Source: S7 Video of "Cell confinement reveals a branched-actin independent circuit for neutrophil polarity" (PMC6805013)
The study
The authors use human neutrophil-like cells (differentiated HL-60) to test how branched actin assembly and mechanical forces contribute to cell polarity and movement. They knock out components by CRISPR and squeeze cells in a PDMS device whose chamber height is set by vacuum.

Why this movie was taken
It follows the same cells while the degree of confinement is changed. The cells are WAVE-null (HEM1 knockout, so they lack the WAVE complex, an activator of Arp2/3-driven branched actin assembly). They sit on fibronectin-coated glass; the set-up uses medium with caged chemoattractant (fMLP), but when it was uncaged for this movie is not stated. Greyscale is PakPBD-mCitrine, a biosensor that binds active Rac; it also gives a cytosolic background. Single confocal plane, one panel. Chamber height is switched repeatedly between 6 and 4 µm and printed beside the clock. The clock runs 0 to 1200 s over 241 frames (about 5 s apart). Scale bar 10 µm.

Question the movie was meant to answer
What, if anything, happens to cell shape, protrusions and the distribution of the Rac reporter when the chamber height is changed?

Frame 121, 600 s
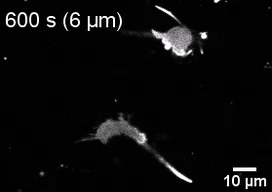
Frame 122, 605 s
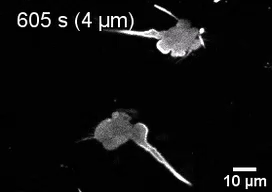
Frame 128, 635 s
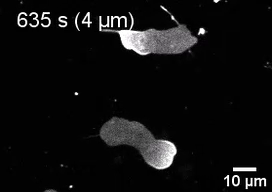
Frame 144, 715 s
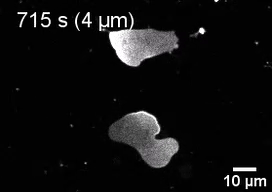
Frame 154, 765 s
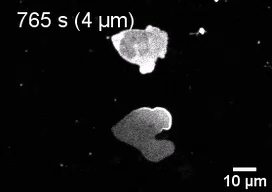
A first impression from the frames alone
Long spikes dilate from the base on squeezing and become lobes. Frames: at 605 s the neighbour's thin spike shows two PakPBD-rich edges around a dimmer core and a swollen rimmed base. The upper cell's spike has an eye-shaped dilation at its base. By 615 s the neighbour's distal spike is gone and a rounded tongue stands in its place. Inference: pressurized cytoplasm inflates the spike's membrane sleeve, so a filopodium-like process can turn directly into a lobe. Tilt into focus could widen the apparent shaft, but would not easily explain the hollow profile and the following tongue.

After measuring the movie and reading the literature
Squeezed cell widens one spike into a lobe
When the chamber was squeezed once, the base of one long spike on a mutant neutrophil-like cell widened and filled with cell contents within about 10 seconds to become part of a rounded lobe; a second cell did something similar less clearly, and two other measured spikes did not widen.

The deciding tests, a z-stack and markers for membrane, actin and cytosol, do not exist for this movie, and no other opened movie (0 of 5) changes height. What follows rests on one squeeze and two cells.

WAVE-null cells at 6 µm make long thin spikes. The first reader said that these open at the base and become lobes when the chamber drops to 4 µm. A lobe does replace the proximal spike in 2 of 2 cells, but a clear hollow shaft that fills is seen in only one.

In that lower cell, at 605 s, two rims run along about 10 µm of shaft and join into an unwidened tip. At 610 s the stretch is 6.0-6.8 µm wide, filled to near body brightness, with the remaining spike folded like a hook on its end. At 615 s the hook is gone and a rimmed tongue stands there, later a bright lobe. The 610 s frame, absent from the stills shown to the first reader, is the best evidence that spike and lobe are continuous.

Much speaks against a wider claim. The first jump is only about 1.3-1.4 times at half-maximum (profiles), and debris changed apparent size at the same step, so focus may explain much of it. Cell body had begun entering the base before the squeeze. Filling is one-sided. In the upper cell, two peaks were already there at 600 s, so its 'eye' may be a stub beside a shaft, and a distal remnant survives. Two of four measured spikes never widen, and one of these is equally bright. Blebs also form away from spikes.

The best reading for the lower cell, about 60%, is cytoplasm driven into an already opening spike base, with bleb-type expansion. Pressure, a single tube and loss of the actin core are inferred. The main rival, about 25%, is an ordinary squeeze bleb advancing over or beside the spike. At steady weak confinement, 5 µm or in hypotonic medium I saw no spike open and fill.

The paper reports the finger-to-smooth switch in this movie, attributes smooth fronts to myosin-dependent blebs, and models squeezed protrusions flattening and merging; I found no single finger followed. Base-outward blebs along filopodia-like protrusions are already published in Theileria-transformed macrophages, and water-driven swellings on filopodia too. What remains new is the coincidence with an imposed squeeze, clear in one of two cells. It is a modest new case of a known kind.

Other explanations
(a) The front advances over or beside the spike, an ordinary squeeze bleb at its base: about 25%. For: entry at frames 119-121, blebs elsewhere, one-sided filling, distal remnant in the upper cell. Against: rims along about 10 µm of shaft joined to an intact tip in one frame. (b) Focus or tilt brings an already wide or hollow process into plane: about 10% for the whole sequence, but it could explain much of the 600-605 s step. For: dim shaft before, debris size change, half-maximum widths. Against: doubling and filling at 605-610 s. (c) Two processes side by side, or a flattened ribbon: about 5% in the lower cell (single peaks at 600 s in most profiles); a live possibility in the upper cell, where two peaks exist at 600 s. The reader's refuting test, a z-stack, cannot be run. (d) Splice or saturation artefact: under 1%; shaft core unsaturated and frames continuous. The distal spike is saturated and its brightness is not interpreted.

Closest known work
Nearest: PMC3782453 (opened), Theileria-transformed macrophages in matrigel: 'membrane blebs expand along existing filopodia-like protrusions, whereby expansion began at the base of the protrusion and extended outward', which the authors take to indicate enhanced intracellular pressure. Same: base-outward expansion along a spike. Differs: gel, spontaneous, 15 s sampling, no imposed squeeze, no Rac reporter, no WAVE loss. Left as new: only that it coincides with an imposed squeeze in a WAVE-null cell, clear in 1 of 2 cells. PMC3616121 (opened): locally released water gives bleb-like swellings on filopodia of AQP9-expressing cells; osmotic, not compression. PMC6805013 (source, opened): finger-to-smooth switch in cell populations and model. PMC12117036 (opened): filopodia in confined migration; passages found do not describe conversion to blebs. PMC6391022 (abstract only): bleb inflation with cytoplasmic inflow.

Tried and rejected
Inflation of spikes in general: rejected, 2 of 4 measured do not widen. Squeeze-triggered onset at the lower base: rejected, entry starts at frames 119-121. Reporter-rich spikes being the ones that widen: dropped, a non-widening spike is equally bright. My earlier reading of the upper cell as a second clear hollow shaft: withdrawn, two peaks precede the squeeze. My earlier fixed-threshold figure for the first jump: kept only with the half-maximum correction. Splice artefact: rejected. S3 Video could not be opened (limit); S4 Video was shown too small to judge spikes.

